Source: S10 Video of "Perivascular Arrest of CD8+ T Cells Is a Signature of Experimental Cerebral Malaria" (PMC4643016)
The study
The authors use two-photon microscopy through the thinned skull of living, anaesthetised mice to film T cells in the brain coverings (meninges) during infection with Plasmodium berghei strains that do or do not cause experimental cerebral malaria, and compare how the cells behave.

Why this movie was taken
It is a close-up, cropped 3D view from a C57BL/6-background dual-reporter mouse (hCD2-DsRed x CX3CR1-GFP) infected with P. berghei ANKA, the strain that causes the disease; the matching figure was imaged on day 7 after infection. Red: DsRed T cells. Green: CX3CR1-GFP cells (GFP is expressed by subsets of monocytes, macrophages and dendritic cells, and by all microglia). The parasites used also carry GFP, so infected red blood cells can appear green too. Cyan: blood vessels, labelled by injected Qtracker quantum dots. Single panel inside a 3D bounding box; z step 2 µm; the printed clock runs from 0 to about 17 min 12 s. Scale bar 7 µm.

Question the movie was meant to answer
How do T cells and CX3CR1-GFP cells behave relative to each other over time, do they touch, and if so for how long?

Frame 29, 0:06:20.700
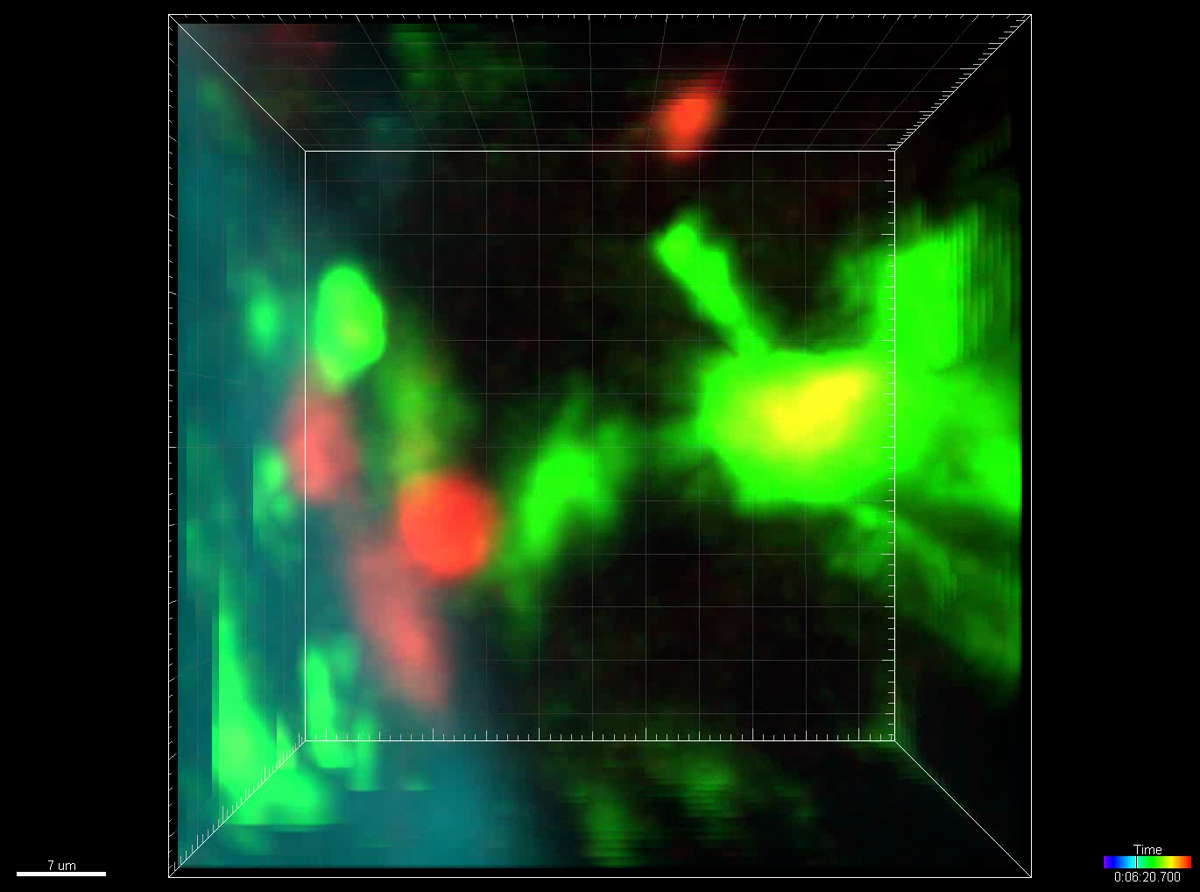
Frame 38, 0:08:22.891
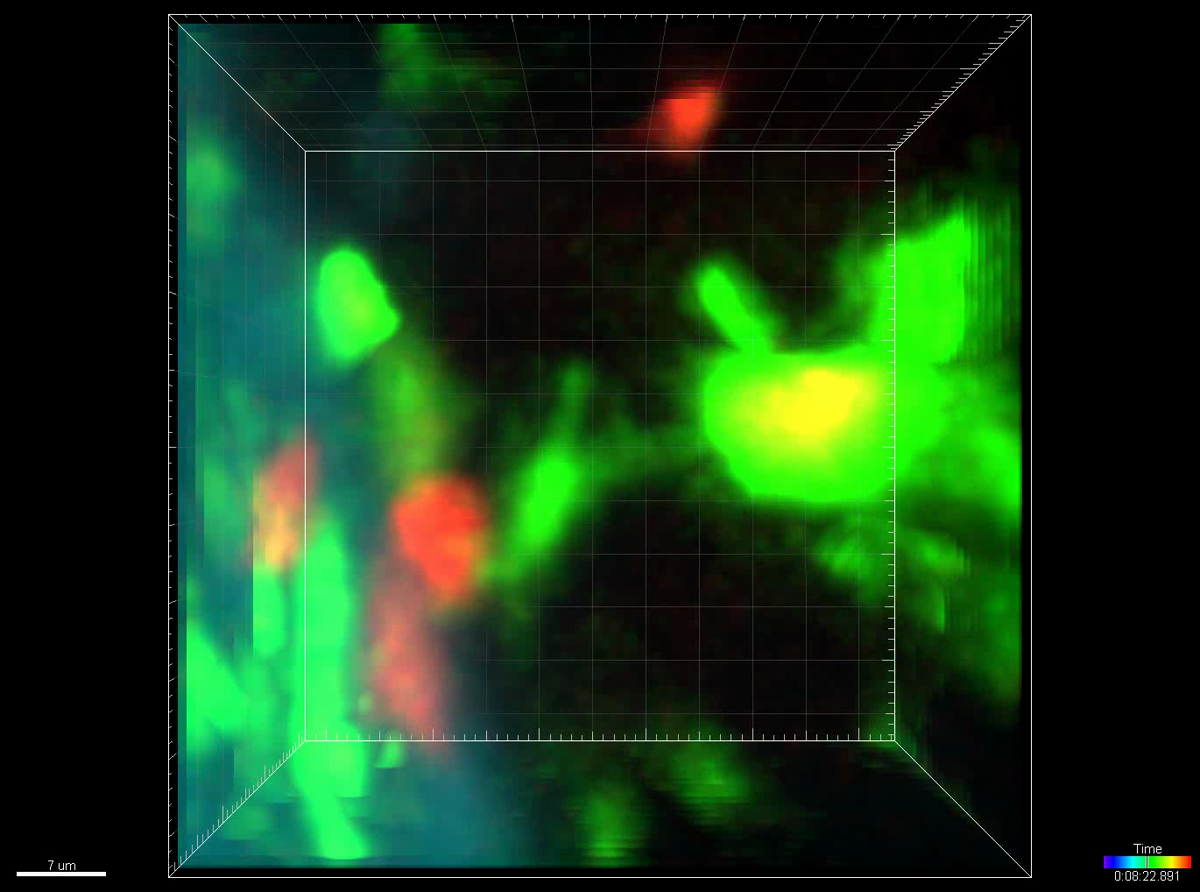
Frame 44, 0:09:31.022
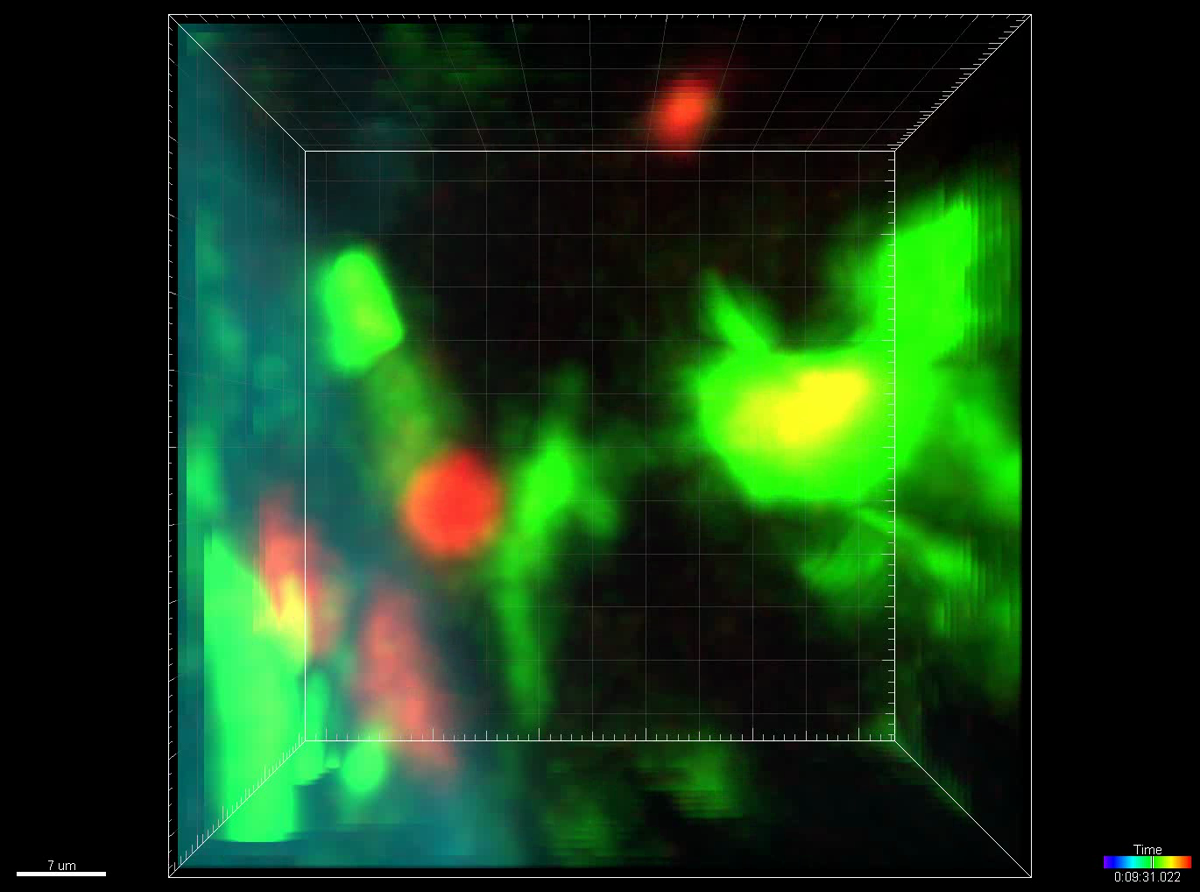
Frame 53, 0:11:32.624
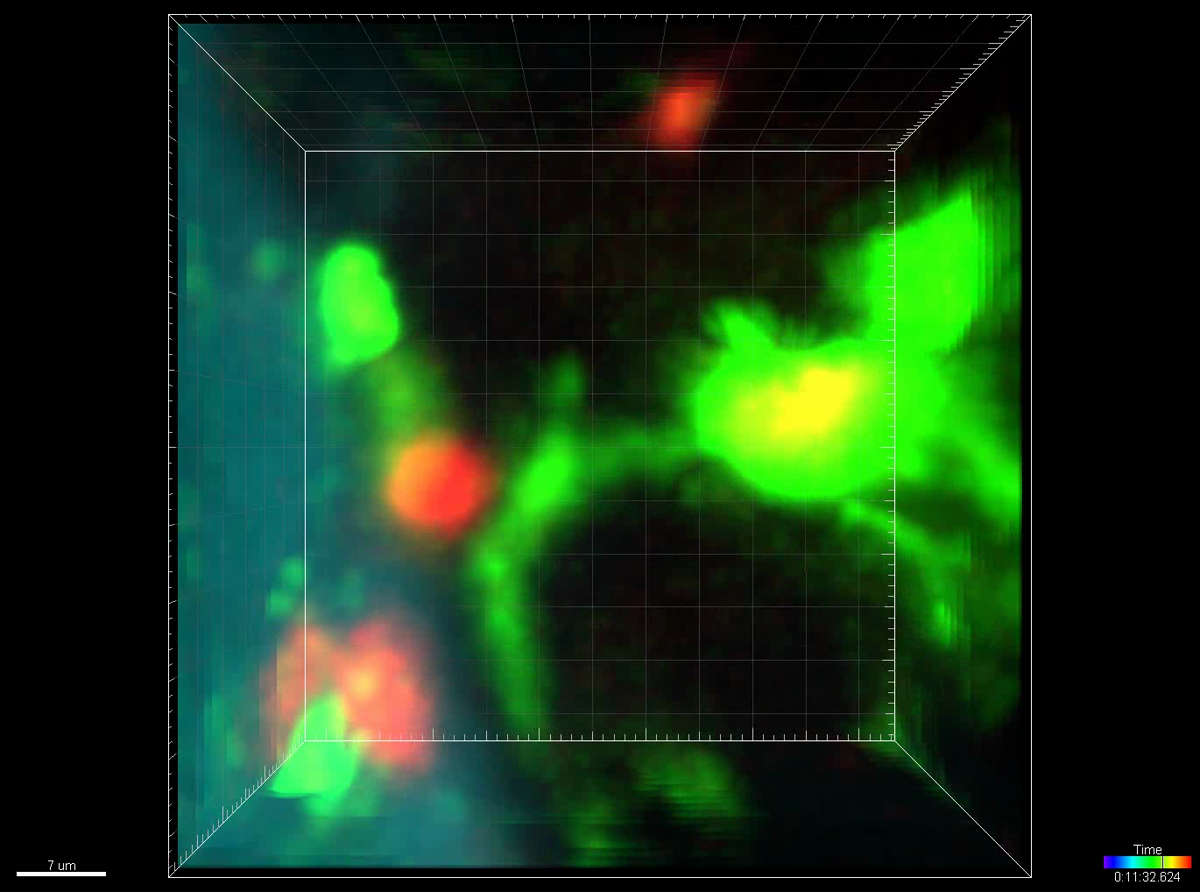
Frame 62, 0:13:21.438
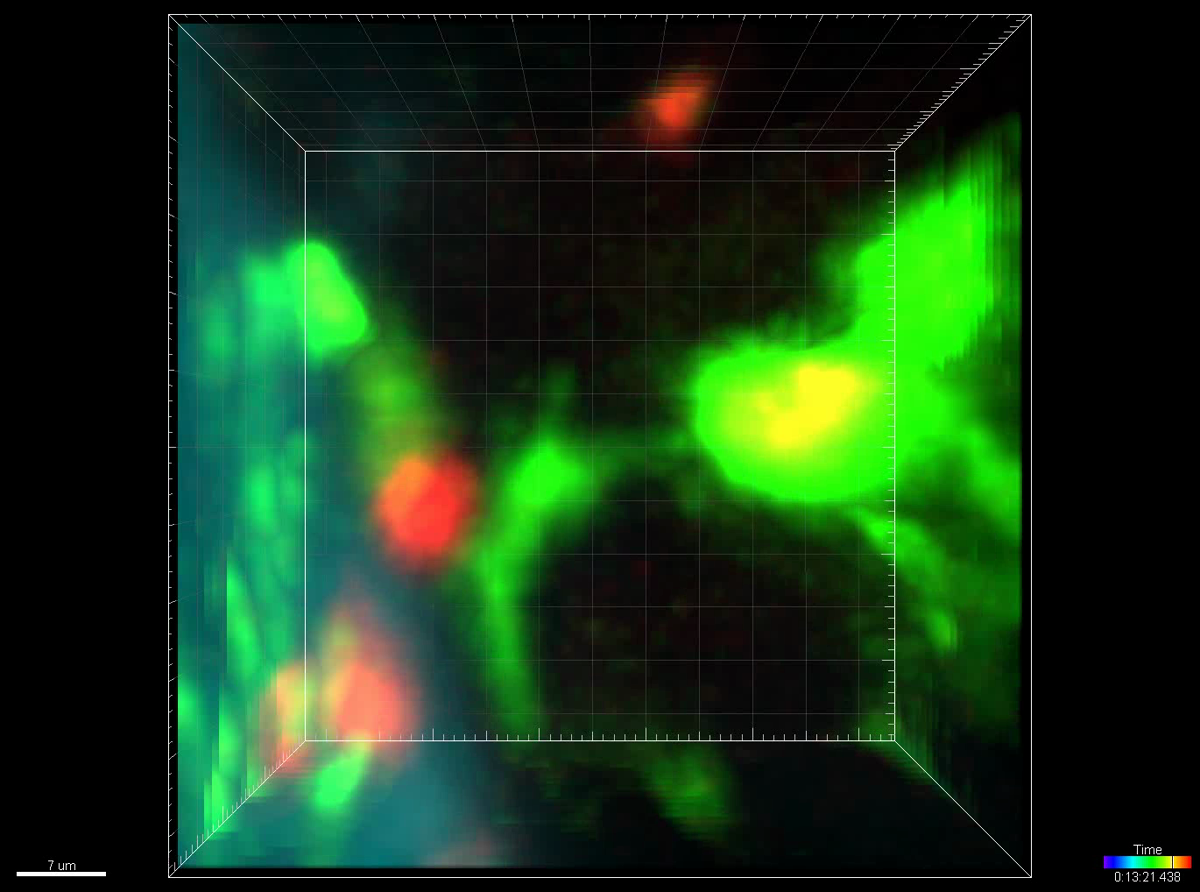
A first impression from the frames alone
The arm's free process shortens and regrows about every 2-3 min, often short when a branch touches the T cell. Frames: the process beyond the T cell is short or faint near 6:20, 8:22, about 10:25, 12:13 and 14:15-15:10, and long again in between. At 8:22, 10:25, 12:13 and 14:15-15:10 the short phase coincides with a thick arm or branch angled against the T cell. Exceptions are 0:00-5:00 and 9:03-9:17 (long process during contact) and 6:20 (short with no contact). Inference: branches may compete for a limited pool of cytoplasm or actin, so that touching the T cell draws material from the free process. This would make renewed contact a partly rhythmic scan by the myeloid cell. Tilt out of the imaged depth is the main alternative.

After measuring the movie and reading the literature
One immune-cell arm pulses, regardless of T-cell contact
In one movie of the lining of a malaria-infected mouse brain, one thin arm of one immune cell appeared to shorten and regrow about every two minutes for four cycles, but this did not follow its contact with the neighbouring T cell, and tilting of the arm out of view could explain part of it.

One process, of one cell, in one movie: that is the evidence, and the decisive test, length in the original z stacks, cannot be run on a rendered movie.

A T cell sits still beside a vessel while a green myeloid cell lays an arm alongside. Beyond the T cell the arm ends in a thin process. The first reader saw it shorten and regrow, often short during contact, and proposed that branches compete for material.

The visible cycling holds up. After dropping five near-repeated frames, minima fall at 6.1, 8.4, 10.2, 12.2 and 15.2 min, the same at five of five thresholds. The period is 113-123 s (p 0.000-0.033). But only three of the four intervals are near 2 min, the process was picked by eye, and the one other free process that I traced has no such rhythm.

Whether the process really shortens is less certain. The part that remains also dims when it is short (110 against 150 grey levels; rho 0.80 nearer the tip), and total arm GFP falls (rho 0.68). Tapering or real loss would do this, and so would tilt out of the imaged depth. The paper's Fig 5C at 15:01 shows arm-side green reaching the top of the stack. I therefore put spontaneous motility at 0.5 and local tilt at 0.4. Whole-tissue movement is unlikely: in a registration that recovered imposed shifts, three neighbouring patches moved only 0.15-0.30 µm and did not follow length. Against that, floor-patch intensity has a weak link with length (rho 0.32), though its depth position does not.

The link with contact is not confirmed. In the cycling phase, gap, shell green and yellow rim all fail (p 0.24-0.94). Over the whole movie the yellow rim does correlate (-0.46, p=0.01), but that comes from outside the cycling phase. Competition fails too: the upper arm gains 0.10 for each unit lost where full exchange needs 1. One alternative box gave rho -0.37, so a small exchange cannot be ruled out.

S8 and S9 say nothing either way, because the screen missed the known process. The source paper reports contacts and their duration, not process dynamics, in the text and figure read. Repetitive dendrite extension and retraction is known in Langerhans cells, and microglial branches move at overlapping speeds. What is left as new is a roughly 2-min spacing in one process beside an arrested T cell. Cause and mechanism are untested.

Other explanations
1) LOCAL TILT OR SWAY of this process in depth as the main cause: about 0.4 (raised). FOR: the stub dims with shortening; total arm GFP falls; Fig 5C at 15:01 has arm-side green reaching the top of the stack. AGAINST: a smooth moving tip; taper and loss of real material would also dim the stub and lower the total.
2) WHOLE-TISSUE DRIFT or an aliased physiological movement: about 0.05. FOR: floor-patch intensity correlates with length (rho 0.32, p=0.02); T-cell x against distal GFP 0.34, p=0.06, best lag 0.57; first registration gave 0.38 with soma x; band-passed right-wall position -0.48 and global brightness -0.47 at best lag. AGAINST: floor depth shift rho 0.08, p=0.57, and centroid 0.25, p=0.12; the controlled registration removes the soma link.
3) BRANCH COMPETITION triggered by T-cell contact: about 0.03. FOR: elbow somewhat brighter when short in the difference image, box-dependent -0.37. AGAINST: slope -0.10, no contact link in the cycling phase. About 2% saturated pixels could hide a little compensation.
4) IRREGULAR motility that only looks rhythmic: not excluded with 3 intervals near 2 min; it sits inside the best explanation and would remove only the word 'periodic'.

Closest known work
NEAREST, opened: PMC9674339, zebrafish microglia: thick branches extend at 6.2 and retract at 3.6 µm/min, filopodia 11.8 and 8.1. Same: dynamic branches at overlapping rates. Differs: efferocytosis, no ~2-min cycle in passages read.
NEAREST in behaviour, opened: PMC2583051, which cites repetitive dendrite extension-retraction (dSEARCH) in sessile Langerhans cells in vivo. Differs: skin, occasional, no period in passages read.
Others opened: PMC4754344, epithelial projections oscillating with T=135 min; PMC10202956, dendritic-cell podosomes oscillating over several minutes; PMC13538037, soma-driven neurite oscillation, argued against simple tug-of-war; PMC6513965, microglial process velocity 1.2-2.6 µm/min towards damage; PMC5131904, perivascular macrophages reaching for parasites in cerebral malaria.
Not opened: PMC13171100 (abstract only).
LEFT AS NEW: only the setting and a roughly 2-min spacing, in one process beside an arrested T cell.

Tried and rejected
Branch competition and contact coupling: not supported. Whole-tissue movement: my first registration returned exactly zero vertical shift for soma and right-hand patches and so was untrustworthy; a windowed version crashed; a third, checked with imposed shifts, found 0.15-0.30 µm with no link to length. The blood-cell patch moved 0.66-1.04 µm in the first version (corr 0.17-0.18) and was not rechecked. Bridge rhythm flagged by the pixel map became a slow decay with no significant peak. The first T-cell mask failed after frame 38 and was replaced. S8/S9 rhythm screen failed its positive control.

